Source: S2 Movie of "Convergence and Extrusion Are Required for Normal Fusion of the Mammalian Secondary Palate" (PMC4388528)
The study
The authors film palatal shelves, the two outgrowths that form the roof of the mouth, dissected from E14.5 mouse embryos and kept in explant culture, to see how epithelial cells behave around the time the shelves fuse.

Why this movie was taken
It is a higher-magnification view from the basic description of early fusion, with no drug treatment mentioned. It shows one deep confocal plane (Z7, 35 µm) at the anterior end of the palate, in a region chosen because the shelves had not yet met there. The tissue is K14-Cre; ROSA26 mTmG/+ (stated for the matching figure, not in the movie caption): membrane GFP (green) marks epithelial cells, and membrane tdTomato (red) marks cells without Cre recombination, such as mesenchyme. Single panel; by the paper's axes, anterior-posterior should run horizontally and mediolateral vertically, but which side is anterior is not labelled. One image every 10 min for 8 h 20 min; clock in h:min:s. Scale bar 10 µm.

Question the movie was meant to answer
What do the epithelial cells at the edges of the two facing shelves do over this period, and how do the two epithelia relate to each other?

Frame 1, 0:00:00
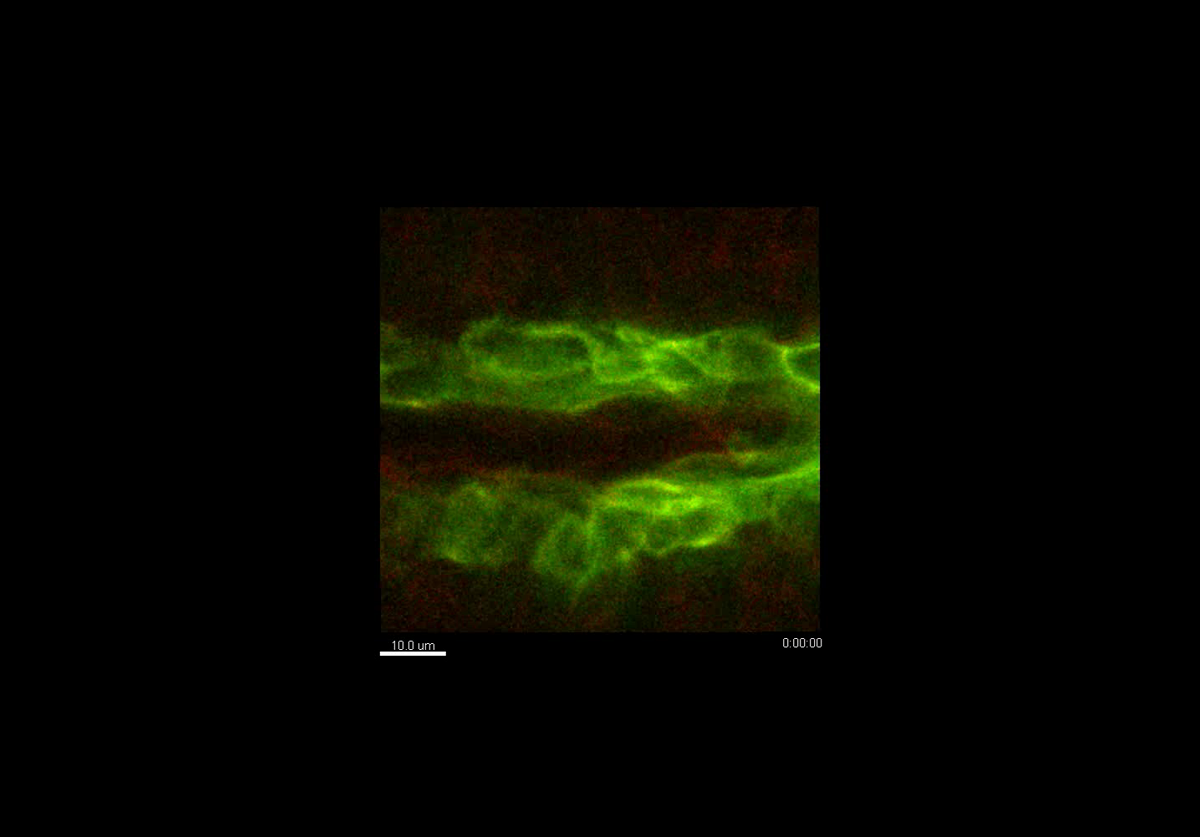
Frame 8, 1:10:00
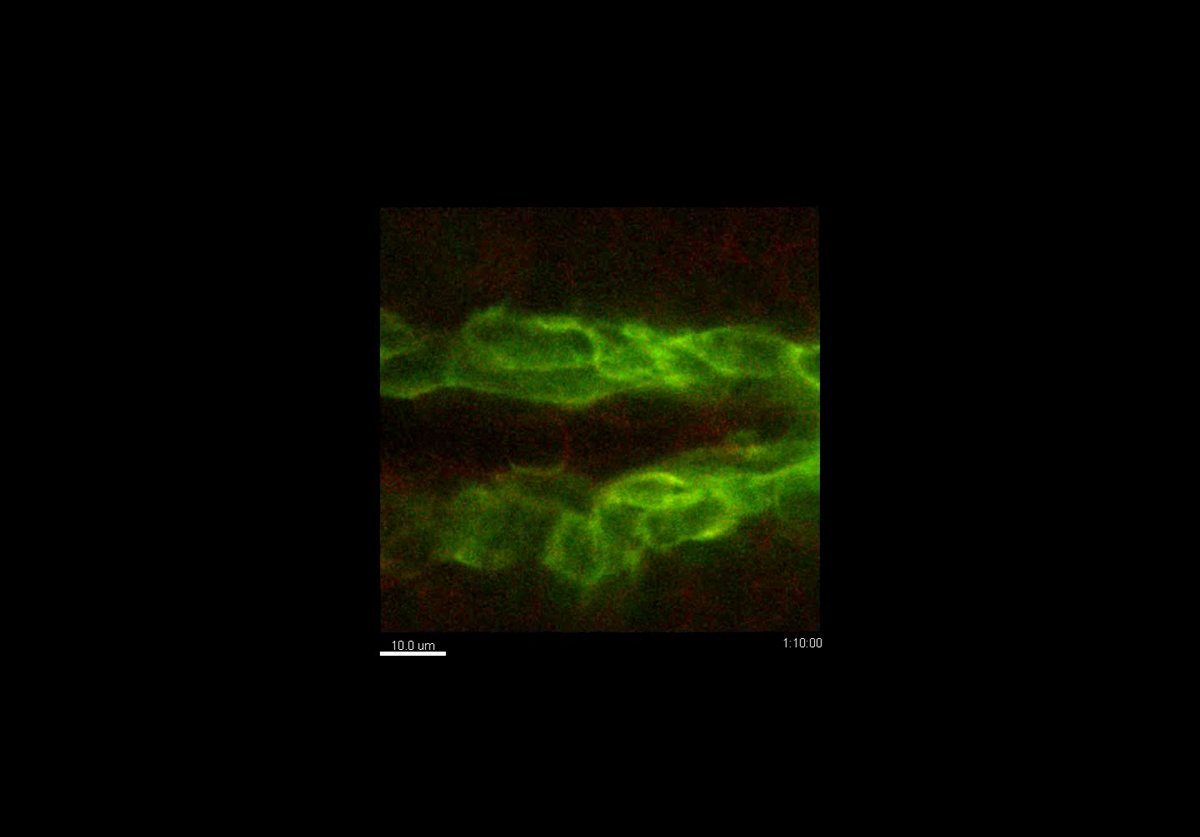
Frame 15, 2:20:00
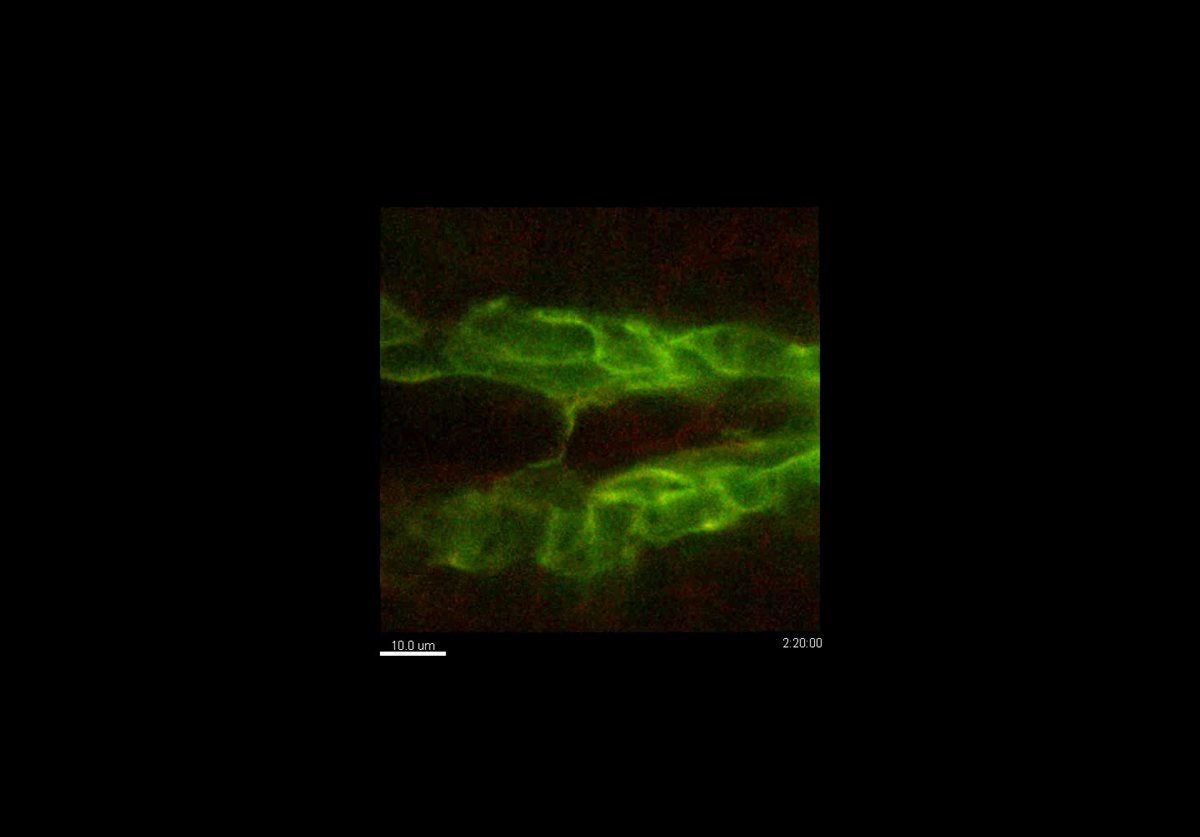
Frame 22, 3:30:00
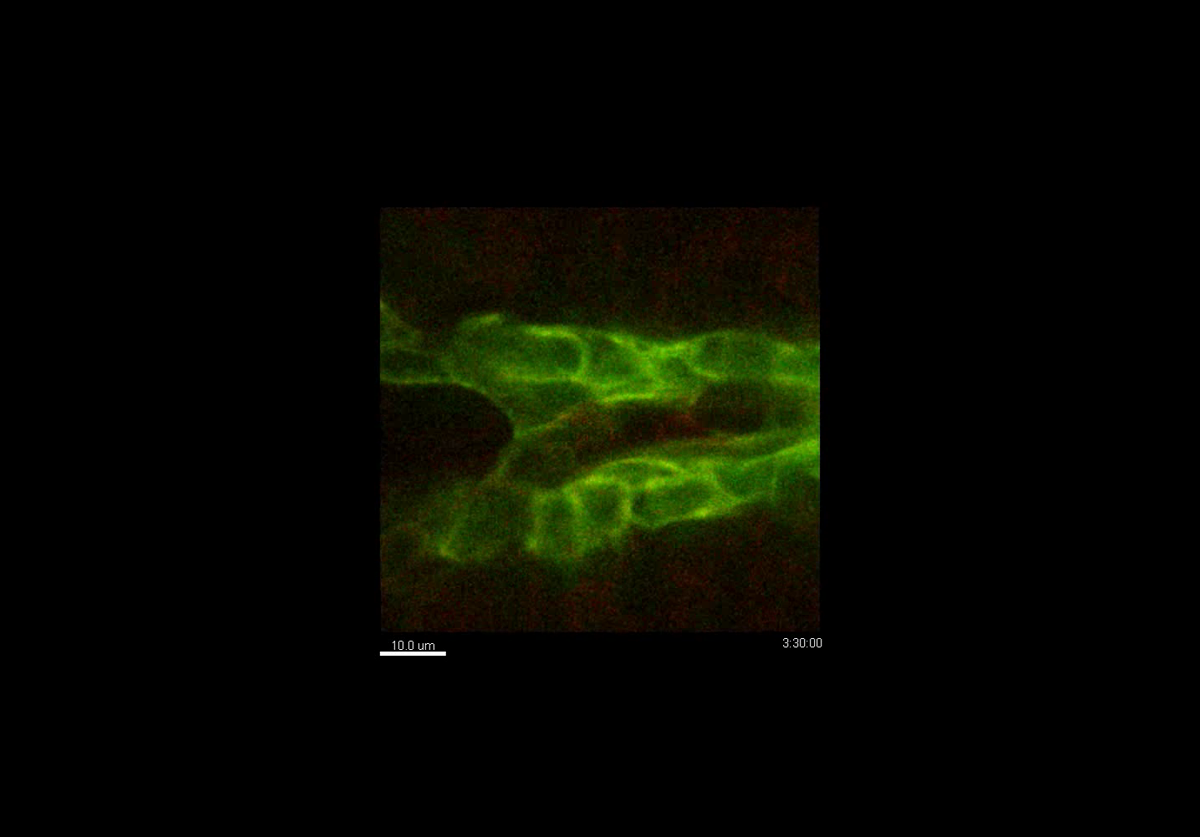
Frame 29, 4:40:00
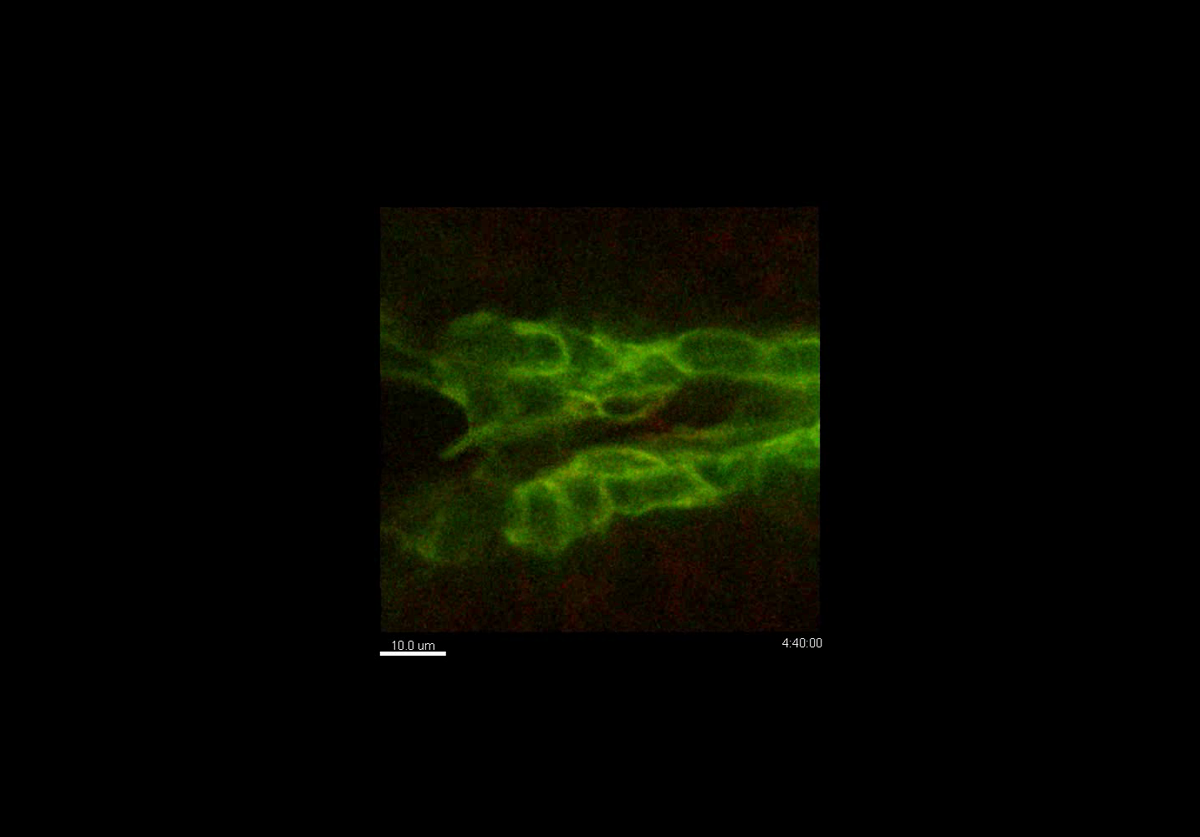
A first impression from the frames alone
A Cre-negative-looking thread spans the gap for over an hour before a GFP-positive bridge forms along nearly the same path. Frames: a fine GFP-positive strand rises from the fainter shelf by 0:40-0:50, with a faint tdTomato thread crossing the gap beside it. The thread persists to about 2:00, and by 2:20 a GFP-positive strand joins both epithelia along nearly that path. Inference: first contact may be made by an unrecombined surface cell, possibly periderm or the edge of a thin sheet, and basal-lineage membrane then follows it. A pioneer role for a cell type expected to be removed would be notable. Caveat: the fainter shelf's cell outlines also look crisper at 2:20 than at 2:00, so a small shift in depth may make the switch look more abrupt.

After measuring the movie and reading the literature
Red-only membrane spans palate gap before green bridge
In the one bridging event filmed here, as two halves of a mouse palate closed in culture, a red-only membrane, possibly the edge of a thin surface cell, crossed the gap for about 90 minutes before green-marked epithelial cells joined along nearly the same line.

What could not be tested comes first. Neighbouring planes, a periderm marker and cutting the thread are needed for depth, identity and cause, and these files offer none. The claim kept is about order, in one plane, in 1 of 1 bridging events.

Two palatal shelves in culture must touch before they fuse. The source paper attributes first contact to protrusions of K14-lineage, GFP-positive cells, and its Fig 1I begins when a bridge is present.

Before that bridge, a curved red line spans the ~9.5 um gap in ten of ten frames from 0:40 to 2:10, at 8-17 noise units. In mid-gap its GFP excess is -3 to +6 through 2:00, where a recombined membrane that red would bring about 12-29. GFP appears on the lower end from about 1:20, drops back at 2:00, appears at the upper end at 2:10, and covers the line at 2:20. No focus change accompanies that step, though there is a slight one at 2:00 and a clear one at 2:30. The reader's order stands, with the start at 0:40.

Some measurements weaken the rest. The bridge lies up to 2.7 um from the red line at its upper end. The tissue side of the line is brighter in red, which suggests a sheet edge, but it is also brighter in green, and was so before the line appeared.

In S1, at a shallower plane, flat red cells fill the same kind of crotch, with a GFP-to-red ratio of 0.16-0.46 up to frame 43, rising to 0.53-0.67 by frame 55, against 1.7-1.9 in epithelium. Their front leads GFP by about 30-48 um. This supports a red web, but S1 is probably the same explant. It also speaks against guidance: a GFP protrusion sat on the web's edge for hours without crossing in that plane. S4 showed no web and S5 was ambiguous, so the web is in 1 of 3 movies and the switch in none.

Periderm is the likeliest identity. A common K14-Cre line leaves palatal periderm unrecombined, shown with this very reporter in PMC10213314. The transgene here is a different one, so this is inference; dead attached periderm or another red cell remains possible.

The paper's figures contain unlabelled red in the gap, and I found no mention of it in the text. Red periderm and its migration out of, or incorporation into, the seam are in print. What I did not find is a red-only span before the GFP bridge, but Saroya 2023, the likeliest overlap, was not opened. The practical point is modest: movies of this reporter scored in green alone may miss an earlier contact.

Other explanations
1. GFP protrusions bridge independently at a narrow place and the red line is a bystander (about 55% as the cause of the shared path; guidance about 20%, rest undecided). For: S1 protrusion stalls beside a red web; bridge offset up to 2.7 um. Against: GFP appears on the line's lower end from ~1:20.
2. The GFP bridge already existed at another depth and moved into plane (20%). For: single plane, 10-min steps, slight sharpness change at frame 13, field change at frame 16. Against: no focus change at frames 14-15; GFP comes from the ends. It would not remove the red-only line in this plane but would remove its priority.
3. Residual tdTomato in a recombined cell (5%). Against: mid-thread G/R near zero. A very recently recombined cell is not excluded.
4. Mesenchymal or other unrecombined cell, or dead sloughed periderm still attached (20%). For: same reporter, no marker or viability test. Against mesenchyme: it lies on the lumen side of intact GFP epithelium.
5. Compression, bleed-through or glow as the whole line (<5%). Against: sharp, curved, ten consecutive frames, red only in mid-gap. Glow does contribute to the left-right difference.

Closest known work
Nearest opened: PMC10213314, K14Cre;mTmG pre-fusion shelves with green basal cells and red periderm; it cites Saroya 2023 that periderm dedifferentiates and joins the seam. Same reporter logic. Left as new: in one live event, a red-only line spans the gap before the GFP bridge.
PMC4083190 (opened): K14-Cre (Andl line) recombines MEE but not periderm; fixed sections.
PMC13594415 (opened): another K14-Cre, basal cells only.
PMC5484519 (opened): live Krt17-GFP periderm migrates out of the seam; no gap-spanning order in the passages read.
PMC9188751 (opened): Krt6a lineage in seam trails; later stage.
PMC6562562 (opened): MEE migration on single shelves; cites Kim 2015 for bridges.
Not opened: Saroya 2023 (PMC10041600), the likeliest overlap; PMC5613774, a protocol by the same group, was unavailable.

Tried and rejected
Faint GFP as the explanation: rejected for mid-gap rows by G/R. Focus jump at the switch: none at frames 14-15, but one plane cannot exclude depth. Isolated filament: not favoured, the two sides differ in red, yet GFP differs too, so this is weaker than it looks. S5 patch as a repeat: not accepted (53 red / 39 green against 25 / 20 nearby, frame 16). S1 edge positions after frame 60: not used, the GFP triangle makes the threshold unreliable.

